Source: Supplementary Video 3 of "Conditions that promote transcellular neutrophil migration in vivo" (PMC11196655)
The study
The authors use 3D intravital confocal microscopy in living, anaesthetised mice to compare how neutrophils leave venules in the omentum and the cremaster muscle, either between endothelial cells (paracellular) or through the body of one (transcellular). They compare wild-type mice with mice whose VE-cadherin is replaced by a VE-cadherin-α-catenin fusion.

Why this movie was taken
It is an overview of one omental venule segment in a wild-type mouse, about 3 h after intraperitoneal IL-1β. Red is injected fluorescent anti-PECAM-1 (CD31) antibody, which labels endothelial junctions. Neutrophils carry LysM-eGFP, but the green channel is left out here (Supplementary Video 2 is the same recording with green), so they are not directly visible. White arrowheads were added by the authors to mark sites of interest. Single panel; z-stacks about 30 s apart for about 20 min, with a printed clock. The printed scale bar is 20 µm (the legend says 15 µm).

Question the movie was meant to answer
What, if anything, happens to the PECAM-1-labelled endothelial junctions at the marked sites while neutrophils leave the vessel?

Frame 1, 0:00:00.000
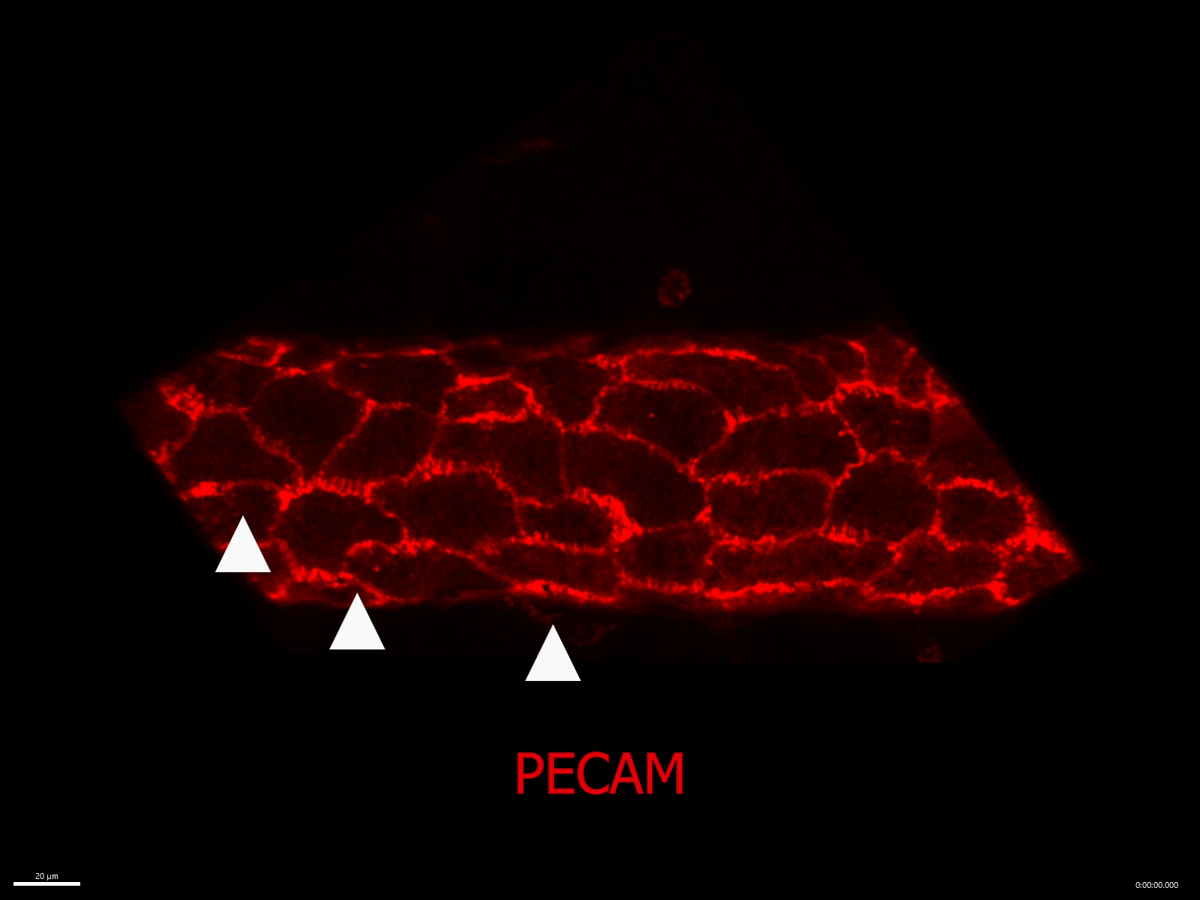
This omental venule is lined by a single layer of endothelial cells, held together by junctions containing VE-cadherin, linked through catenins to actin, and PECAM-1, which the injected antibody labels. About 3 h after IL-1β, the endothelium should be presenting adhesion molecules and chemokines that arrest neutrophils and guide them out; this is known from other work, and the neutrophils' own channel is omitted here. A neutrophil can part two cells at their shared border, where homophilic PECAM-1 contacts assist it, or tunnel through one cell's body. A paracellular passage should open a pore within a PECAM-1 line; a transcellular one should open a PECAM-1-rimmed hole away from it, leaving the border intact.

At the start the monolayer is largely intact: continuous PECAM-1 borders enclose polygonal cells, many stretched along the vessel. Some borders are thin lines, others broad and comb-like, probably where neighbouring cells overlap and interdigitate. Near the rightmost marked site, a thickened border already contains a small PECAM-free gap, a candidate paracellular pore, with faint PECAM-1 outlines just outside the vessel. A smaller gap may lie in the border near the middle site. The roughly 9 µm PECAM-1-outlined body in the tissue carries no LysM-eGFP in the companion version of this recording, so it is probably not a neutrophil; it may be another PECAM-1-bearing leukocyte.

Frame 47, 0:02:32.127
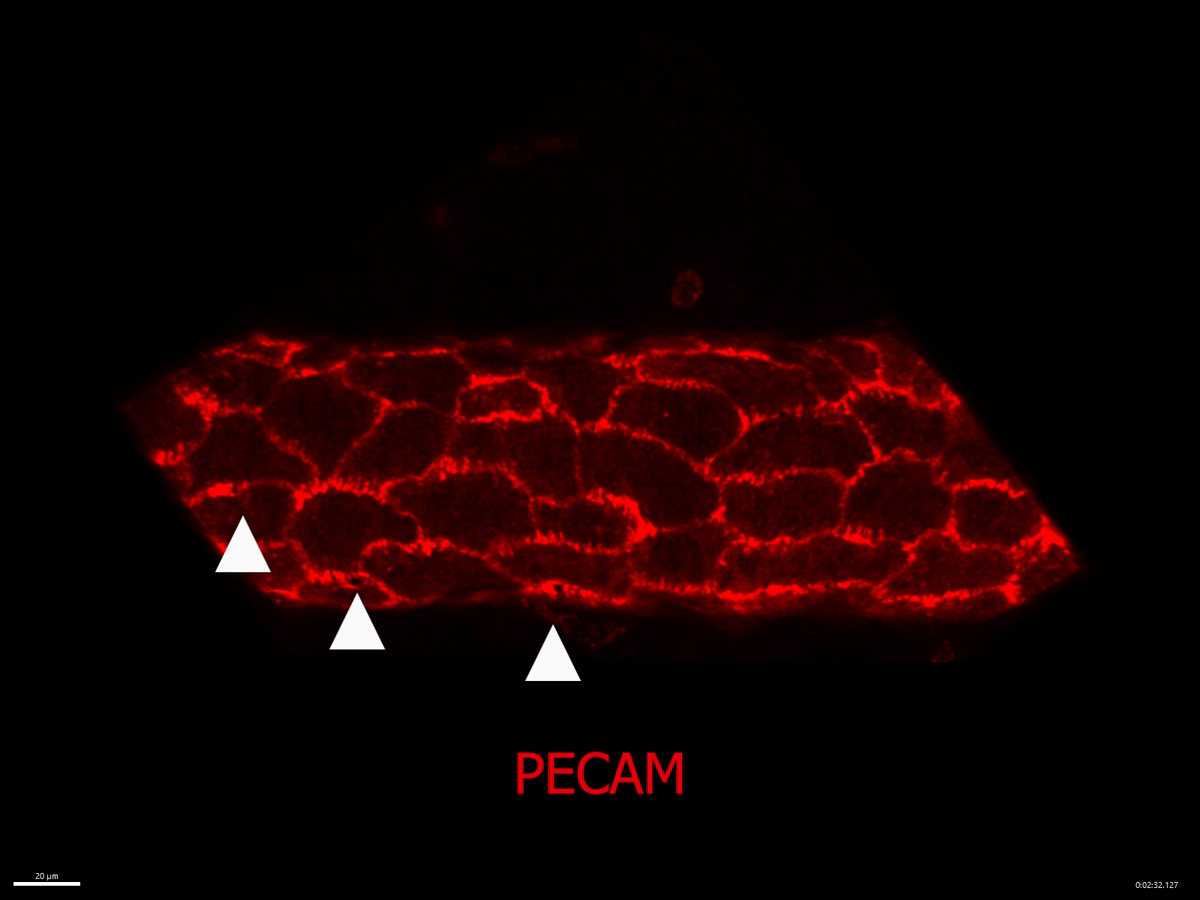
The endothelium is opening locally at all three marked sites while the rest of the monolayer holds its contacts. At the rightmost site, the gap in the thickened border has become clearer and rounder, roughly 2-3 µm across, and PECAM-1 still lines its edges. By about 2 min, a distinct PECAM-poor gap also shows in or beside the border near the middle site, where it was only suspected before. At the leftmost site, a narrow PECAM-poor slit, under 2 µm wide, now cuts the border at the end of its thickened stretch. These positions favour paracellular pores, with PECAM-1 and VE-cadherin contacts probably pushed aside rather than destroyed. The companion version with the neutrophil channel shows GFP-positive cells over these openings, which supports neutrophils as the cause.

An unmarked, comb-like border between two large cells in the upper right also gains a faint dark dot. Elsewhere the borders keep their pattern, which argues against general junction loosening or cell retraction. The vessel has drifted a few micrometres along its axis, and the PECAM-1-outlined body outside shifted with it, so it shows no clear migration of its own.

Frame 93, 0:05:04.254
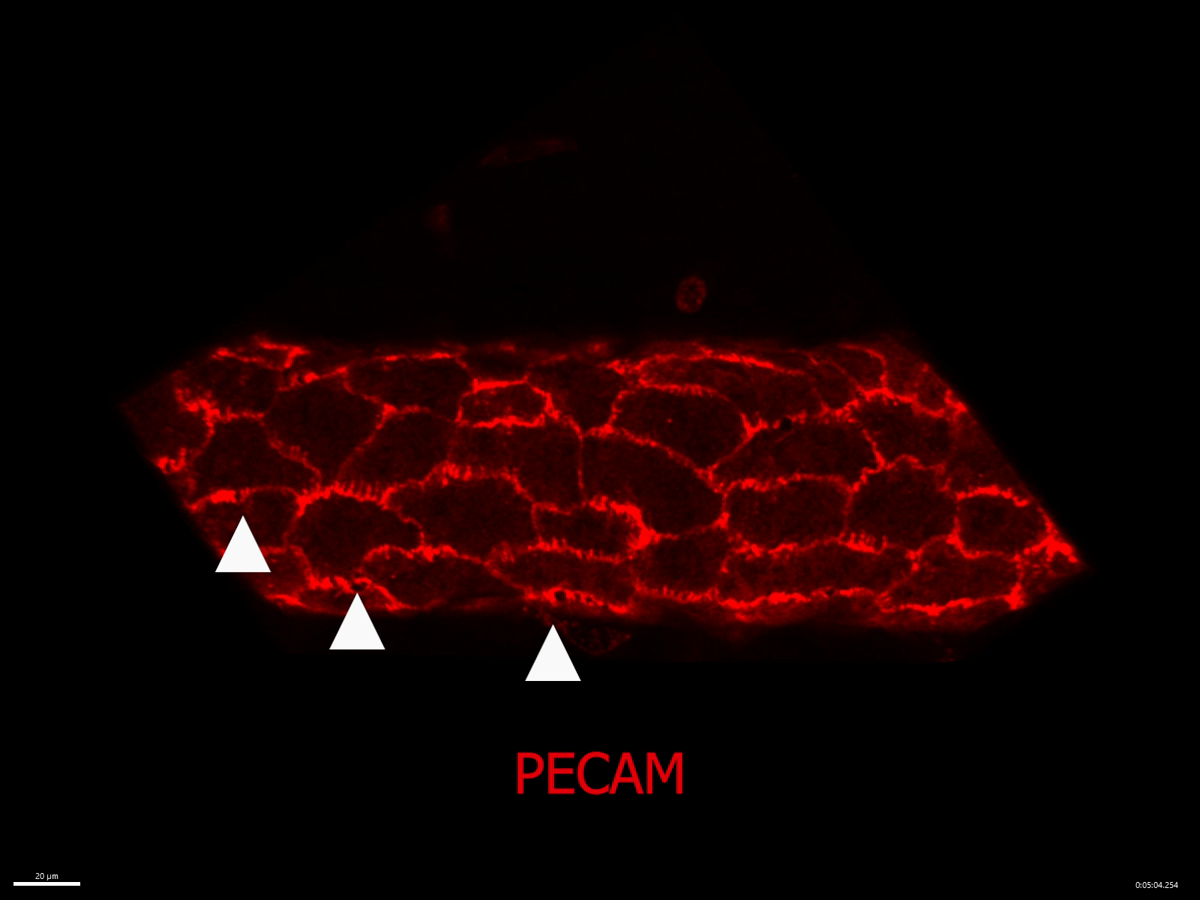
The endothelium is widening a gap at an unmarked border in the upper right part of the vessel, between two large cells. It was only a faint dot at 2.5 min, becomes a clear PECAM-poor hole by about 3.5 min and is roughly 4 µm wide by 5 min. It lies in or just beside the comb-like border, with a faint PECAM-1 line curving into the cell below. The companion version shows no GFP-positive cell in this hole, so a neutrophil is an unlikely cause; a GFP-negative leukocyte or a spontaneous junctional gap are possible. A second, smaller unmarked gap forms in the lower right border.

At the rightmost marked site, the pore persists and widens to about 3 µm with PECAM-1 around it, so it has stayed open or been reused for about 5 min. The middle gap also stays open under a loop of border PECAM-1, with a tiny spot forming just inside it. The slit in the leftmost border persists. Neighbouring junctions hold, so each opening remains a local event within an intact monolayer.

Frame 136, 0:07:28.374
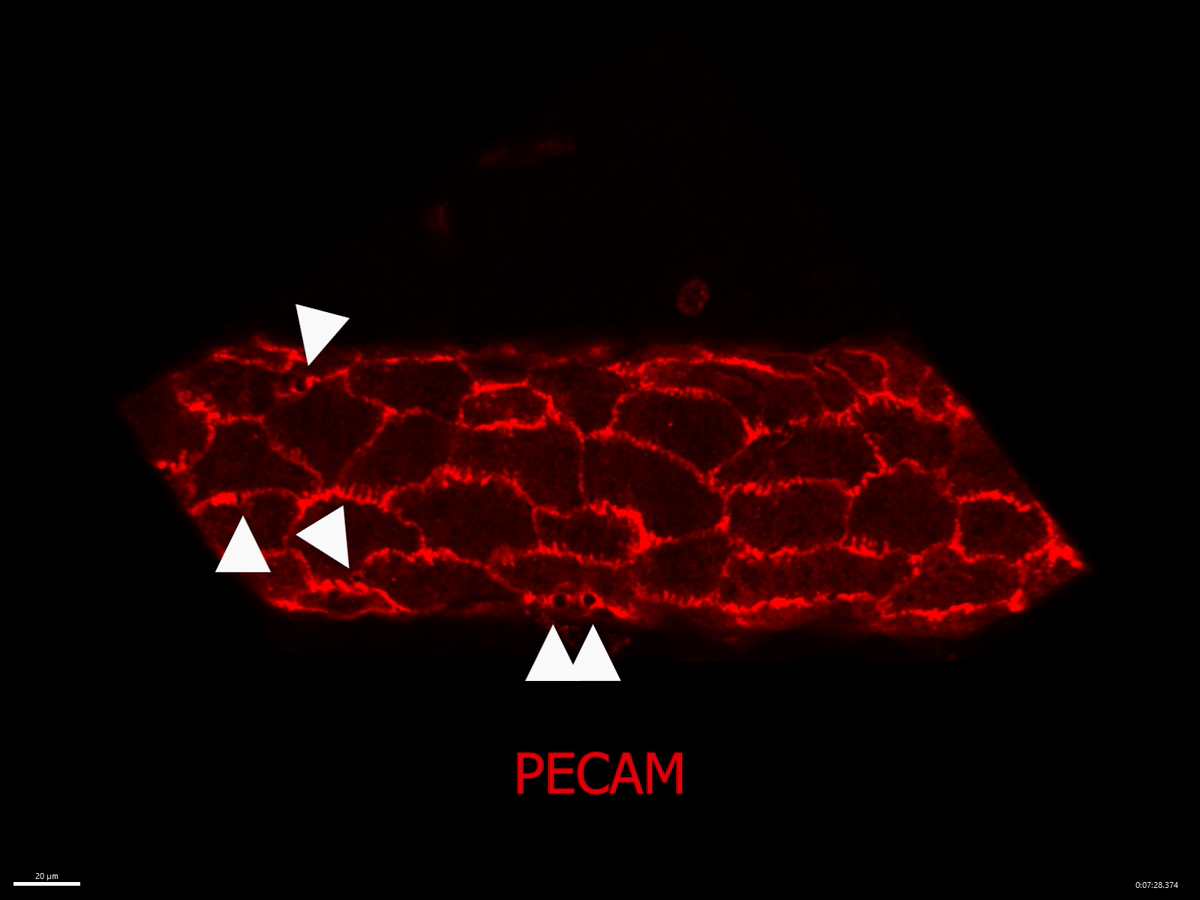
The endothelium now holds two pores side by side at the rightmost site. By about 6 min a second PECAM-free hole has opened roughly 9 µm from the first, and both become clear, round and PECAM-rimmed, about 3-4 µm across, with a dense PECAM patch between them. Such clustering fits an exit hotspot, where local chemokine, adhesion molecules or an already loosened contact probably draw successive neutrophils. Both holes lie along the thickened border, favouring paracellular passage, though a transcellular pore hugging it remains possible.

At the newly marked upper left border, small openings form on either side of a short PECAM-1 bar. Meanwhile, the unmarked upper right gap shrinks until the comb-like contact looks nearly continuous again, so that junction reseals within minutes, which argues for displaced rather than destroyed PECAM. The middle gap closes by about 7 min, while the spot just inside it becomes a PECAM-rimmed hole about 2 µm wide, now marked in its own right. The exit has therefore moved a few micrometres rather than simply ended. The slit in the leftmost border remains open.

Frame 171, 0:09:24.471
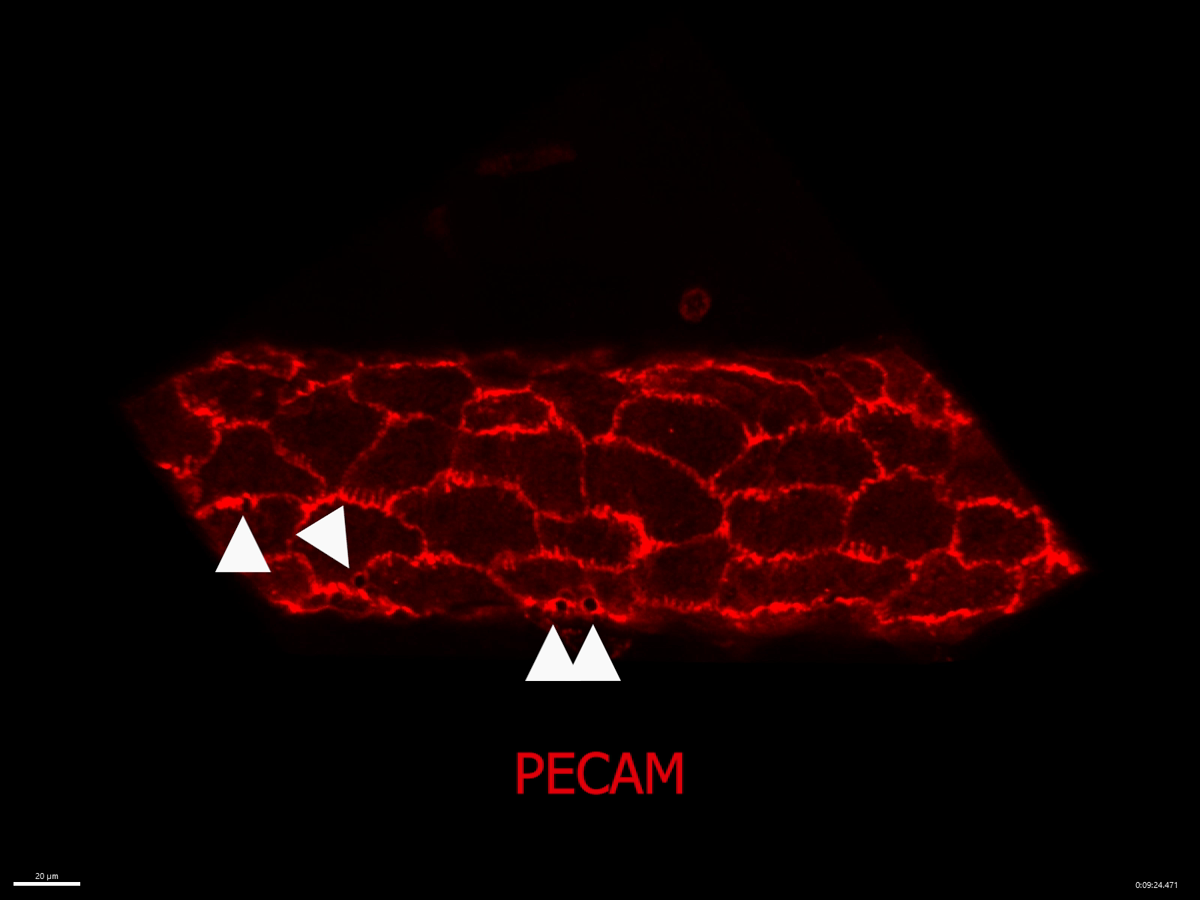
The endothelium is closing one exit while enlarging another. At the upper left border, the small PECAM-rimmed pore fades from about 8:10, and by 9:24 PECAM-1 again runs across the site. A faint PECAM-1 arch now bulges from that border into the cell below, consistent with a leukocyte having cleared the contact and moved alongside it. Near the lower left, the round hole widens to about 3 µm by 9:24. It lies at the pointed end of an endothelial cell, beside where borders converge, so passage between cells seems likely. Its thin rim leaves a nearby transcellular route possible.

The slit in the leftmost border reaches its widest, about 2.5 µm, and a second small opening shows briefly beside it at about 8:35, so this long-standing gap is probably letting a cell body through rather than just starting to open.

Both pores at the rightmost site persist, the left one slightly smaller, and low PECAM-1 arches have formed on the inner side of each. A neutrophil may still occupy each pore, or their contacts reseal slowly. Surrounding junctions remain intact, so barrier loosening stays confined to these exits.

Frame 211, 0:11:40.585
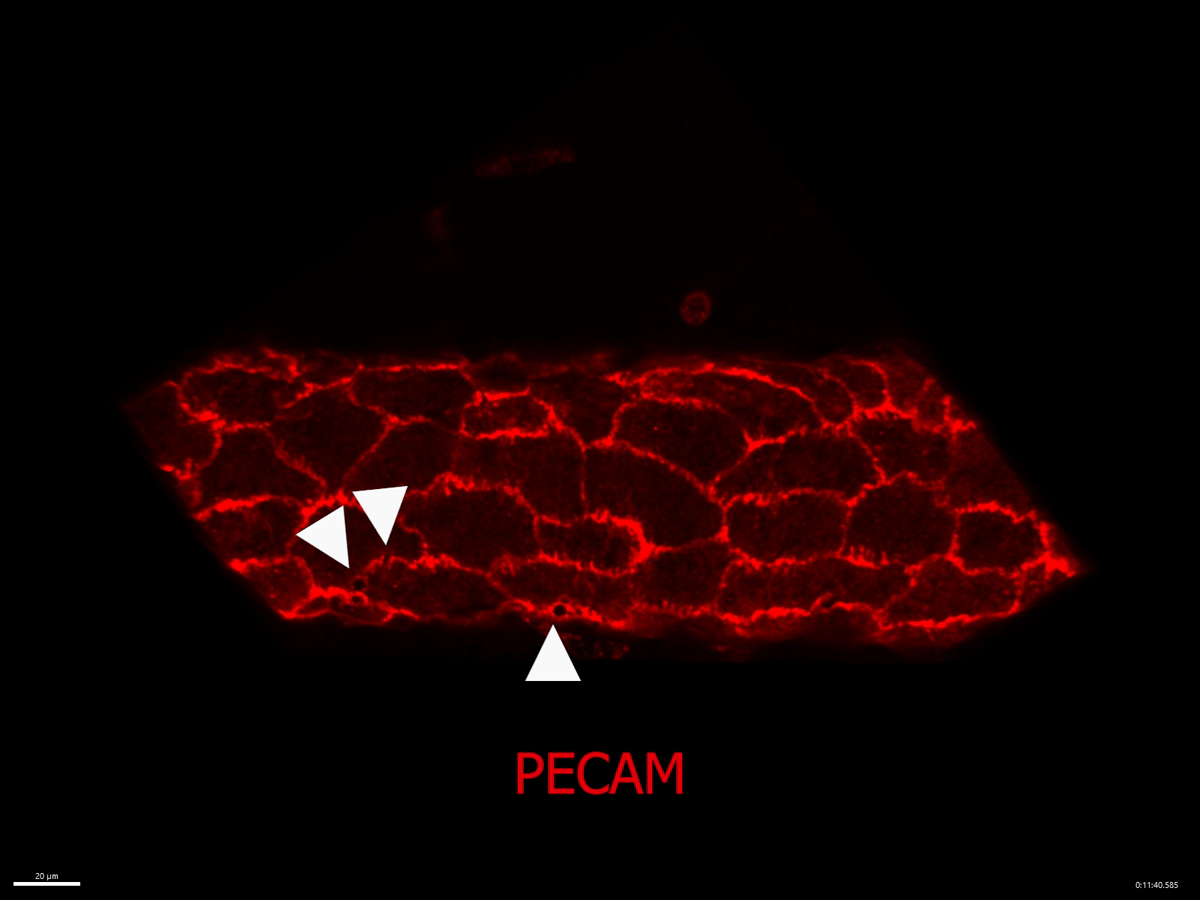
The endothelium reseals one of its paired exits while the neighbouring pore stays open. At the rightmost site, the right-hand pore shrinks from about 10:00 to roughly 2 µm at 10:36 and is closed by 11:08. As it closes, a PECAM-1 arch on its inner side expands into the endothelial cell, reaching about 9 µm from the border, then fades by 11:40. In the companion version a GFP-positive cell lies within this arch, so it probably outlines a neutrophil that has just crossed and still presses against the endothelium. The left pore remains round and rimmed at 11:40. Since the contact only micrometres away closes within about a minute, slow resealing seems a less likely reason for its persistence; a neutrophil probably still occupies it, or another has followed.

The leftmost border has also resealed, by about 9:35, after some 9 min with a slit, and faint PECAM-1 arches spread into the cell beside it afterwards.

Near the lower left, the hole beside the converging borders stays open at 3-4 µm, and by 11:40 a second, smaller PECAM-rimmed opening is clear next to it, possibly a new exit cluster. The newly marked border just above shows only a thin slit, not yet a distinct pore. Surrounding contacts hold.

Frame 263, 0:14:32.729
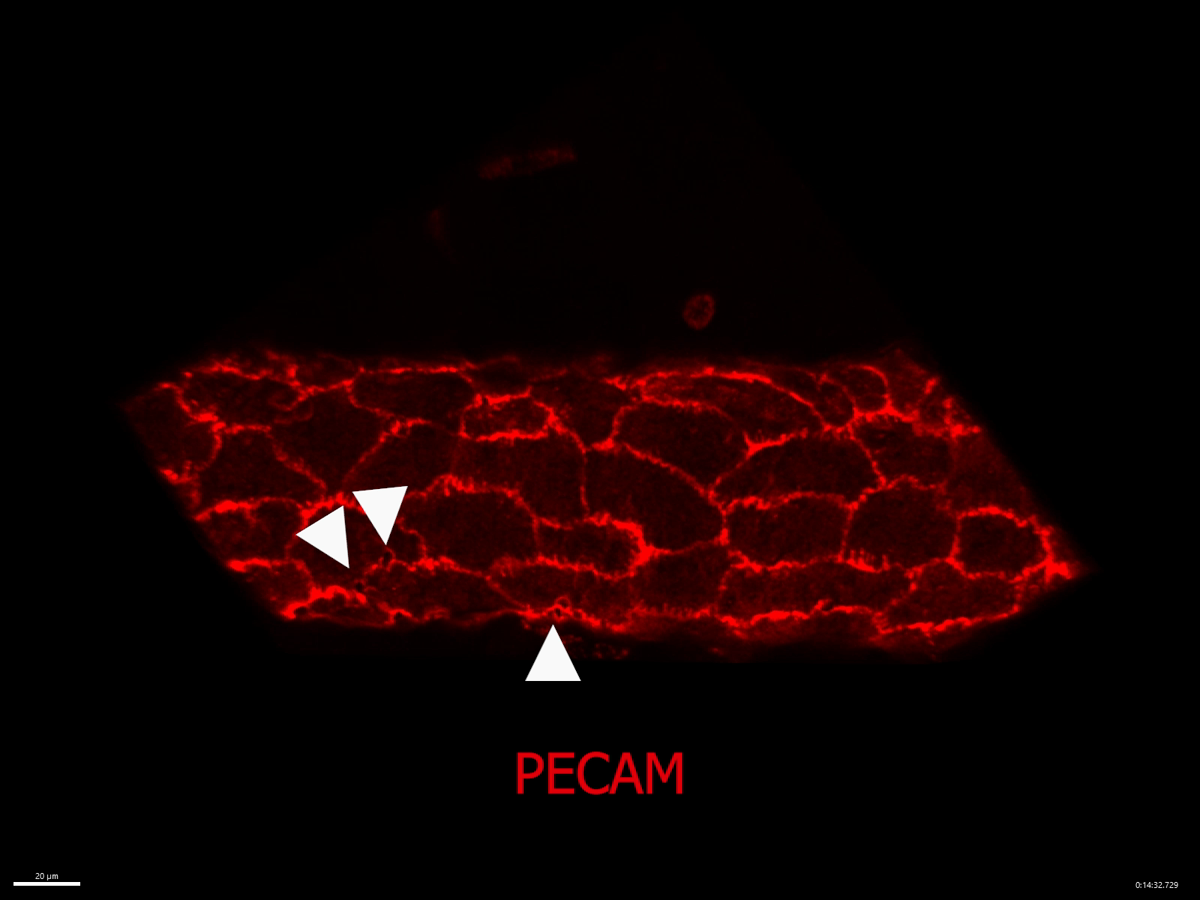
The endothelium opens a new exit on the left while closing its two longest-lived pores. At the upper of the two left marked sites, the slit becomes a rounded, PECAM-rimmed hole by about 12:13, widens to 3-4 µm by 13:20 and is already narrowing at 14:32, so it fills and shrinks within minutes. From about 13:20 a faint PECAM-1 arch grows from its side into the endothelial cell, partly behind the marker.

The remaining pore at the rightmost site is still dark and open at 13:20, but by 14:32 it has contracted to a shallow spot about 2 µm wide. A separate PECAM-1 arch, about 5 µm across, has grown on its inner side over the same minutes, and the companion version shows GFP signal inside it. A neutrophil lying against the endothelium beside the pore would explain both, although an endothelial sheet rising around the cell would look similar.

Near the lower left, the larger hole narrows to a small spot and its smaller neighbour is gone, with thick PECAM-1 now in its place.

The right half of the vessel keeps most contacts; an unmarked gap in its lower border stays open beneath a hooked end of PECAM-1. The PECAM-1-outlined body outside barely moves.

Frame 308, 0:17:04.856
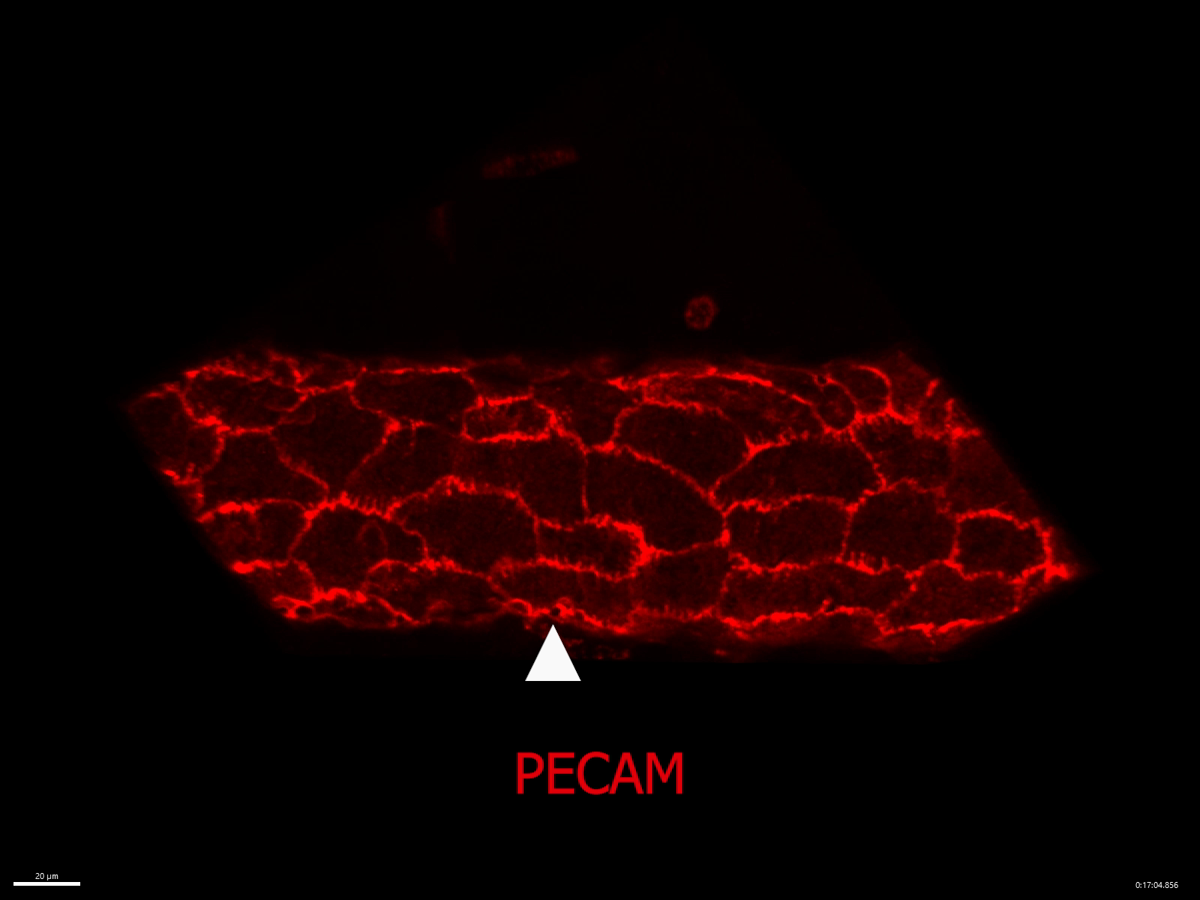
The endothelium reopens its most-used exit while the left-hand cluster seals. At the lower border that is still marked, the pore is almost closed at about 15:00, then a dark, rimmed hole about 2-3 µm across shows again by about 16:00, within a micrometre or so of the old position, and remains open at 17:04. The PECAM-1 arch on its inner side persists beside it. A second leukocyte may be using the already loosened contact, or the first may have stalled there and pushed again; PECAM-1 alone cannot separate these.

At the left sites, the lower hole has filled by about 15:30 and the upper one thins to a slit and seals by about 16:30. PECAM-1 again traces a nearly continuous border along the lower edge of the cell, consistent with displaced junctional membrane returning. Just above it, a PECAM-1 arch that began beside the upper pore now stands clear within the cell's outline, well inside the borders, and encloses no PECAM-poor hole. In the companion version a GFP-positive cell fills it, so it probably outlines a neutrophil that crossed at that pore and lies against the endothelium, as described for subendothelial crawling in cremaster venules (PMC6303217). Most other contacts hold.

